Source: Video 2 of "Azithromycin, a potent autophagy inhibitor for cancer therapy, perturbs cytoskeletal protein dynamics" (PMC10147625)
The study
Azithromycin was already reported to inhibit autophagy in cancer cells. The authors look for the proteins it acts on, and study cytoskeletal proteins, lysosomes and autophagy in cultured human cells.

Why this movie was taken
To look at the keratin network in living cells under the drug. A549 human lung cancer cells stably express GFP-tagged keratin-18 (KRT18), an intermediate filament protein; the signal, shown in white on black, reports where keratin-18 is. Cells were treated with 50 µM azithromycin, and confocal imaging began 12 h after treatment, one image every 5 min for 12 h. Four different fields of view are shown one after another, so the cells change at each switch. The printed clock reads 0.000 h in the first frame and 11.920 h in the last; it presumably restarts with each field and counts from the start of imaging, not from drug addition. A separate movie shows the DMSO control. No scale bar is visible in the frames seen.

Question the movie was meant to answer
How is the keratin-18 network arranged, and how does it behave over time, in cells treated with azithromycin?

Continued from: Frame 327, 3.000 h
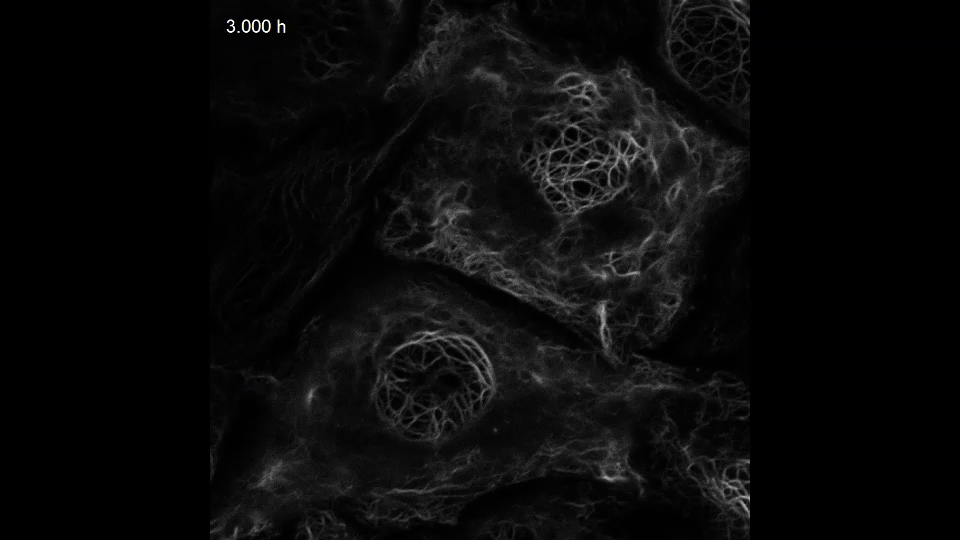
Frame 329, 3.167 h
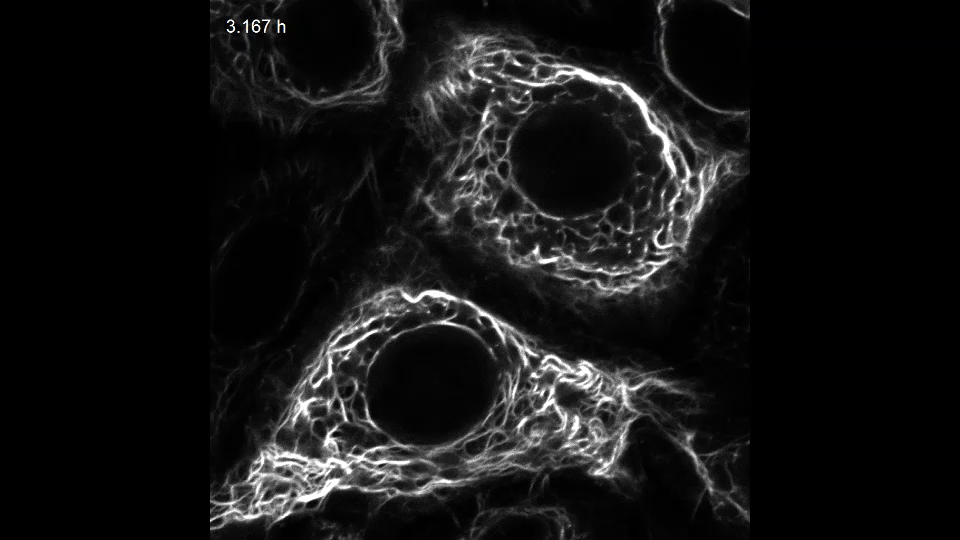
The cells have not rebuilt keratin in ten minutes; the focal plane has climbed back from the probable basal side to mid-nucleus, so thick KRT18 bundles return in every cell together. That confirms the scaffold never dissolved, and the passage reads like a short series of sections. Near the base, a net lies against each nucleus; slightly higher, at 3.084 h, the net fades as rings and a surrounding honeycomb appear; by 3.167 h the nuclei are empty, widened discs edged by thin rings. Each cage is therefore a basket continuous with the cytoplasmic mesh, while the heaviest cables run above the spread base.

In the upper cell, short pieces and dots again lie between nucleus and lower margin, where the slightly lower level showed connected mesh. They come and go with the plane, so they are probably steep filaments cut across. The lower cell's curled bundles and gap also return, pointing to a lasting structure above the base, perhaps around a vacuole.

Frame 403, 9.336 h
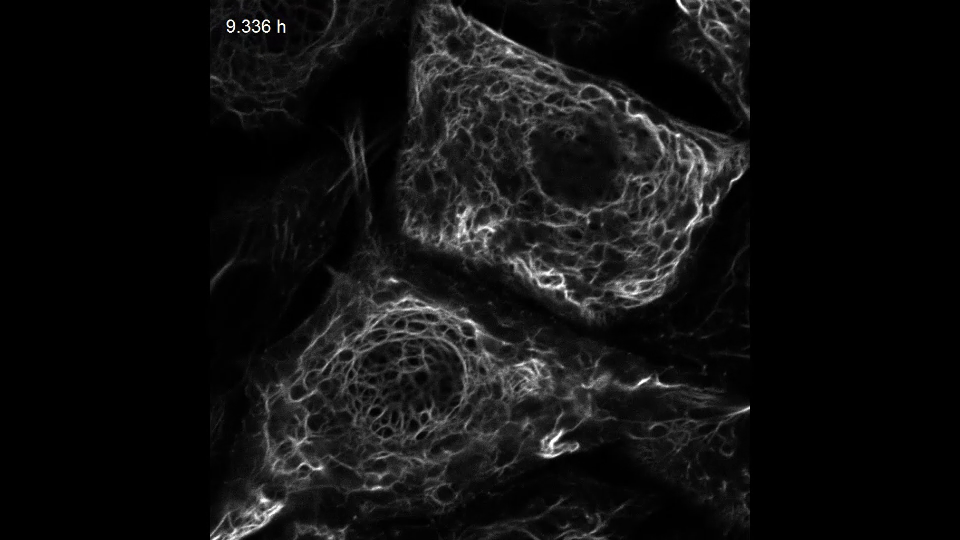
The upper cell spreads and gives up its heavy marginal keratin cable without dividing, about 21 h into treatment. It extends a corner away from its lower neighbour by about 6.3 h and becomes angular. Its KRT18 arc thins as rounded meshes fill the cytoplasm, probably because spreading pulls bundles apart and redistributes filaments. How far bundles in general become finer is less sure: a lower focal plane, indicated by nets over both nuclei from 4.17 h, exaggerates the initial change, and the signal also fades steadily, about as much as in the study's DMSO cells, which makes cables look thinner.

Its margin facing the lower cell instead holds a dense band through about 8.3 h, which then splits into clumps, consistent with local tension followed by release.

The lower cell's curled outer bundles separate into two groups by 4.17 h, then dwindle to a loose tangle and a compact knot. The large gap there did not last, weakening my vacuole reading. However, a small round loop beside its nucleus persists from 4.17 to 9.34 h, fitting an enclosed body or stable cross-links. Its nuclear net sharpens late, probably partly through focus.

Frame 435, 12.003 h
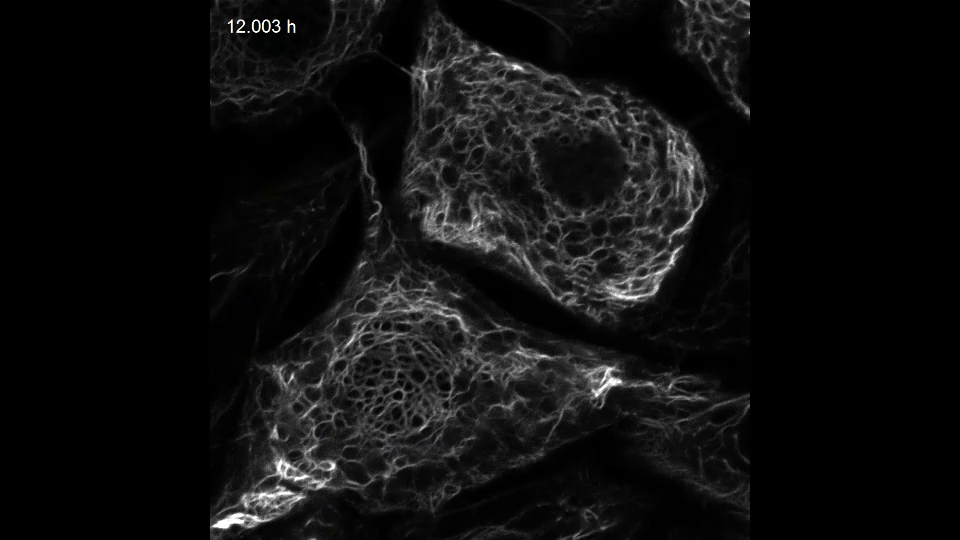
The cells keep a connected keratin scaffold about 24 h into treatment, pulling in some margins and rebundling KRT18 there without dividing. The upper cell's pointed right corner persists through about 11.6 h, then retracts by 12 h, leaving a rounded edge with dense parallel bundles. This reverses part of its earlier spreading and fits contraction packing filaments together. Its clumped margin facing the lower cell instead smooths into a long, slanting band by 10.7 h, while the cleft widens.

The lower cell's compact knot disperses by about 10.7 h, and a new kinked bundle gathers near its pointed end by 11.6 h, so such knots are transient. Its upper tail changes from straight parallel strands to a wavy cord, probably slackening.

The brief dimming near 11.1 h, with a net over the upper nucleus, is another drop toward the base, not disassembly. Rounded meshes now fill the upper cell at a similar mid-nuclear level to 9.3 h, so its honeycomb is sustained; DMSO cells in this study also contain rounded meshes, so the pattern alone does not mark a drug effect.

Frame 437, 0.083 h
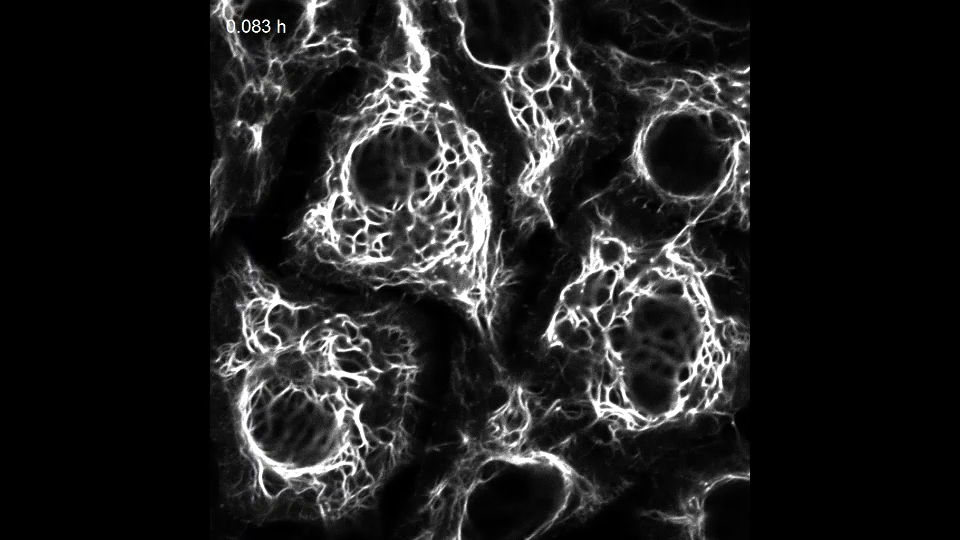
These are different cells, again after about 12 h of drug, and their keratin forms coarse, strongly bundled scaffolds. Thick KRT18 rings enclose the nuclei, and faint nets or parallel strands crossing several of them again fit a three-dimensional basket. The cells are more crowded than in the last field, but brightness alone cannot show that they contain more keratin.

Rounded gaps now recur in all four fields, so honeycomb is a consistent arrangement under the drug. Its geometry varies: the top-centre cell has angular meshes drawn out along its tail, as a branching network under tension would, while the right-hand cell has large, round loops beside its nucleus that better fit wrapping around vacuoles or swollen lysosomes. Both causes may operate.

Within five minutes the nuclear rings hold, while the right-hand cell's outer clumps open into loops and the upper-left cell's top cable narrows. Rapid bundle movement or a slight focal shift could explain this. The dots at that cell's lower corner lie beside intact cables, so they are not evidence of mitotic disassembly.

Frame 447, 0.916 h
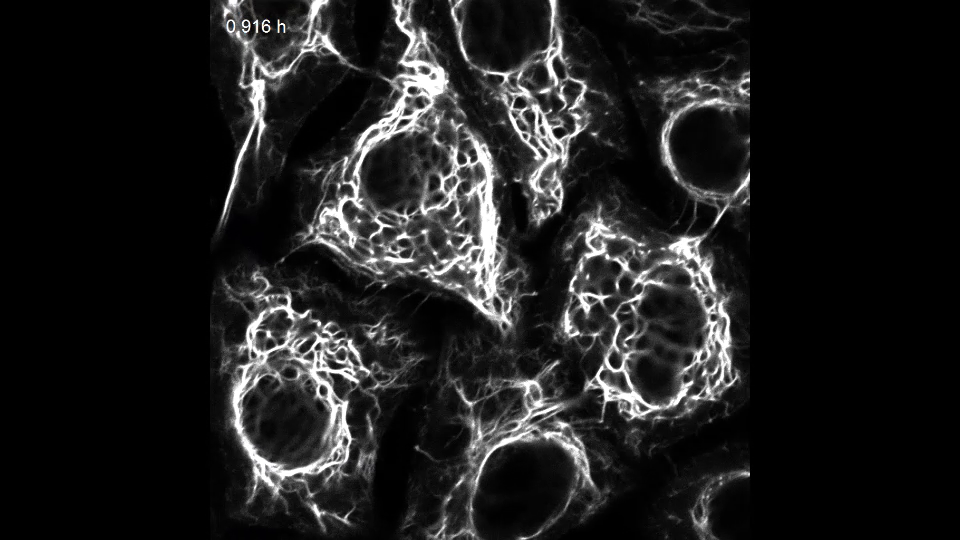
The cells align their keratin along lines of pull, and neighbours appear to share some of that load. In the upper-left cell, a loose clump becomes a long, straight KRT18 cable by 0.5 h and persists. The large honeycombed cell beside it condenses filaments along its concave lower margin and draws out its corners, probably through actomyosin tension between adhesions.

The bottom cell replaces a tangle above its nucleus with strands converging on the right-hand cell's near corner. That link appears by 0.25 h and strengthens from about 0.67 h, suggesting a desmosomal contact, though no junction is labelled. The upper-right cell moves its nucleus and cage away together, while a taut strand still reaches the right-hand cell.

In the right-hand cell, the topmost round loop flattens by 0.5 h, but a teardrop-shaped loop beside the nucleus lasts from 0.25 h, so roundness alone does not establish a vacuole. Its nuclear net shifts from polygons toward transverse strands, perhaps through stretching or slight vertical movement.

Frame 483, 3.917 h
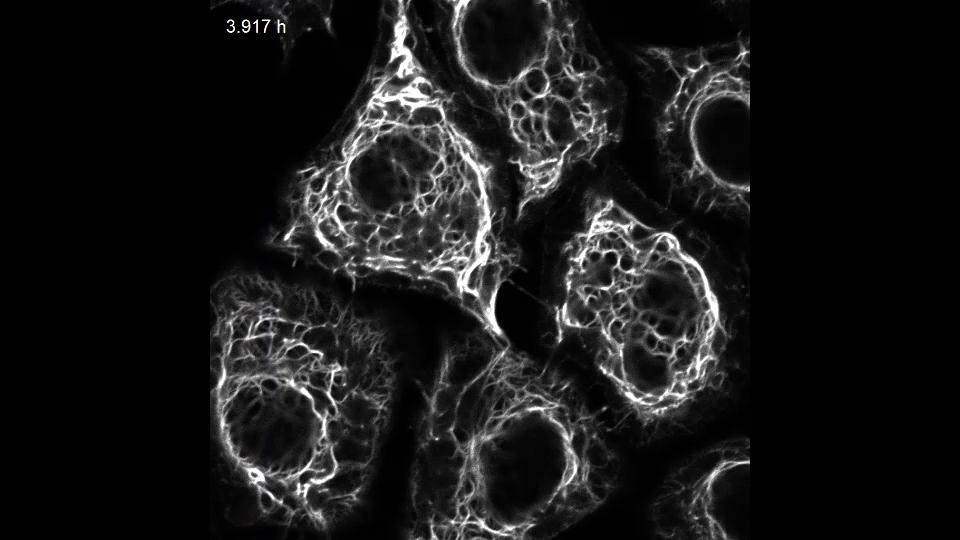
The cells let go of some lines of pull and reorient keratin along others, without dividing. The upper-left cell keeps its long KRT18 cable until the cable kinks and shortens at 2.4–2.9 h; by 3.4 h most of the cell has withdrawn from view, probably after losing an adhesion. The bottom cell's thick strands toward the right-hand cell thin by 2.4 h, then disappear. Its filaments instead fan toward the large central cell's lower corner, which sharpens into a dense tip by 3.9 h. The link I read as a desmosomal contact was therefore temporary, and load may now pass to a different neighbour.

The right-hand cell, also losing its strand to the upper-right cell, gathers a smooth marginal arc, consistent with contraction. The lower-left cell spreads its tangle into a fine fringe.

The top-centre cell's angular meshes round up as its tail shortens. Released tension could explain this without vacuoles, although enlarging bodies would look similar.

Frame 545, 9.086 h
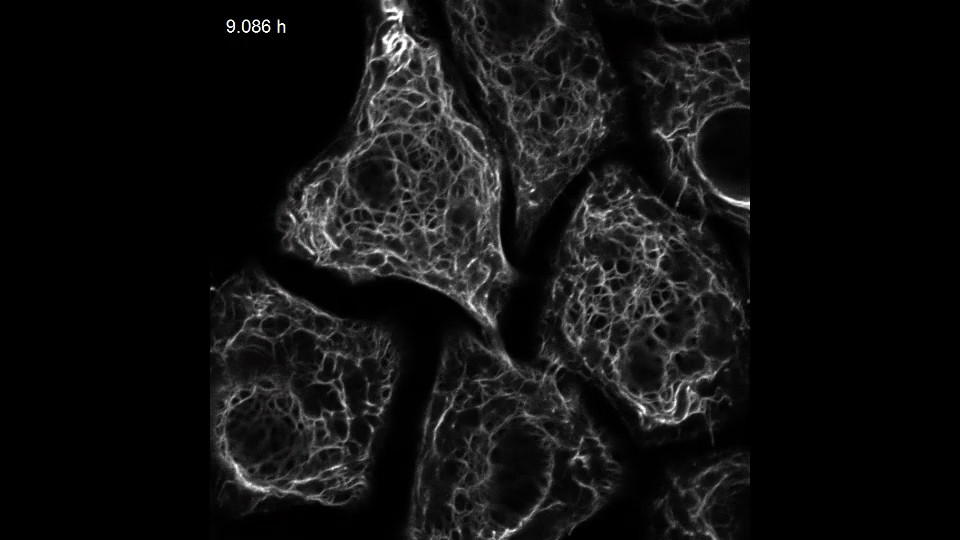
The cells spread and undo some of their thick keratin cables, about 21 h into treatment. The right-hand cell's marginal arc kinks by 4.75 h, shortens to a remnant by 5.7 h and then disperses while KRT18 fills its widening cytoplasm. The central cell's side cable curls and thins similarly. Lower tension probably lets bundles loosen and their filaments redistribute. Kinking and shortening show real remodelling; the general shift toward finer, dimmer mesh is weaker evidence, because the signal fades steadily, about as much as in the study's DMSO cells, and the focal plane may have dropped.

The top-centre cell's large loops give way to fine mesh by about 7.3 h as it broadens, so many honeycomb gaps are remodelled. In contrast, two adjacent round loops in the right-hand cell persist for most of this interval, favouring enclosed bodies, perhaps swollen lysosomes.

The central cell's lower tip withdraws by 5.7 h, then re-extends to the bottom cell, whose strands meanwhile reach the right-hand cell's corner again. These contacts are therefore renewable, not simply lost. The central cell's tightly coiled upper tail survives, so unbundling is local.

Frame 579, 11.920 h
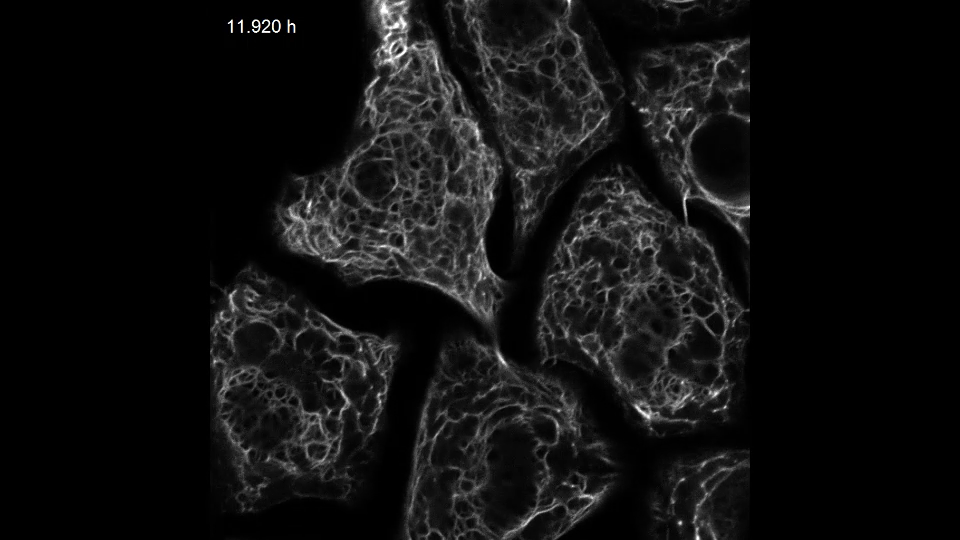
The cells keep their keratin cages to the end, about 24 h into treatment, while bundles, meshes and contacts turn over locally without division. The right-hand cell's wavy lower cables break into a fine tangle by about 10 h, and a compact bundle later gathers at that margin. Its lower-left corner holds a KRT18 strand to the bottom cell around 10–11 h, then lets go by 11.4 h as a strand toward the upper-right cell straightens, probably under tension. The central cell keeps its link to the bottom cell, narrowed to a taut tip.

The lower-left cell disperses the thick arc beneath its nucleus by about 10.5 h and forms a large round loop above it by 11.4 h. Rounded meshes also return in the top-centre cell, so honeycomb can re-form after loosening. Of the right-hand cell's paired loops, only one stays distinct, weakening my case for two enclosed bodies.

This turnover is slow beside the study's DMSO cells: across this field, a patch of network still resembles itself half an hour later far better than in any DMSO field. The drug's clearer mark is therefore slowed movement, whereas rounded meshes occur with and without it.

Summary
Keratin-18 filaments form a basket around each nucleus, continuous with a branching cytoplasmic mesh and thick marginal cables. Actomyosin tension probably gathers mesh into bundles, and its release lets them kink or spread. These cells had been in azithromycin for about 12 h at the start of each field and about 24 h by the end. Their networks keep remodelling, but more slowly than in the study's DMSO movie.

In field one, a cell divided by 1.0 h and another soon after 2.67 h; in the large right-hand cell, honeycomb emerged beside the nucleus from about 7 h. In field two, margins contracted and bundled by 2.6 h, then two cells dismantled their cages, divided at about 4.75 and 5.1 h, and had caged daughters by 8 h; a third, faint cell divided at about 8.4 h. In field three, a fine mesh condensed into a marginal cable within 0.75 h; a focal shift at 2.9–3.0 h revealed polygonal nets over nuclei, and the upper cell's marginal cable had loosened by 9.3 h. In field four, neighbours exchanged taut strands while some coarse bundles kinked and dispersed. Non-dividing cells that could be followed kept connected scaffolds, although one in field one lost its thick cage from view while retracting and later regained a mesh.

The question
Under azithromycin, keratin-18 forms connected nuclear cages, rounded or polygonal honeycomb meshes and locally dense bundles. Field two at 2.583 h and field three at 2.167 h show this best; field three at 12.003 h shows a net over the lower nucleus, and field four at 11.920 h shows finer meshes and large loops. Over hours the network bends, bundles, loosens and re-forms without general collapse; near-complete disassembly accompanied division and reversed.

The DMSO movie supplies the missing comparison. After allowing for local drift, network patches keep 0.60–0.66 of their pattern (correlation) over 30 minutes under the drug, against 0.35–0.44 with DMSO, where about 0.25–0.28 is chance; all four drug fields exceed all four DMSO fields. The best-matching patch shifts over 15 minutes are also about half as large or less. This agrees with the authors' own statement that azithromycin suppresses keratin-18 movement. Arrangement separates the groups less well: DMSO cells also have thick nuclear rings, nets over nuclei, mitotic dots and rounded meshes. Four fields each, focal changes and unequal reporter signal limit the comparison, and no pre-drug state is shown.

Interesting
1. Azithromycin slows the network yet leaves it able to bundle, kink and re-form. Weaker inward transport, slower assembly or less cell movement could each do this, because the measurement does not separate them. Confidence is high that these fields move less than the DMSO fields, low for mechanism. Bleach-recovery and tracked filament flow in KRT18 cells, with labelled actin and microtubules, would separate them.

2. Dividing cells convert filaments to dots and regain filaments within about 10–15 minutes of cleavage, so the drug leaves this rapid switch working even while interphase movement is slow. Confidence is high for reversibility, low for normal speed, because no complete DMSO division was timed here. Compare timing with DMSO, and test phosphorylation-site KRT18 mutants.

3. Some rounded loops last for hours, while others are remodelled. Keratin may wrap swollen lysosomes or vacuoles, but nets against nuclei show that branching or cross-linking can make similar meshes, and DMSO cells have about as many rounded gaps. Confidence is moderate that loops have more than one cause, low that the drug causes them. Image a lysosome marker with KRT18 in three dimensions, with DMSO and after washout.

4. Bundles look finer late in fields three and four, but the signal fades by about 40% and DMSO cells fade and change texture similarly. Individual cables do kink and disperse; a general drug-driven loosening is not supported.

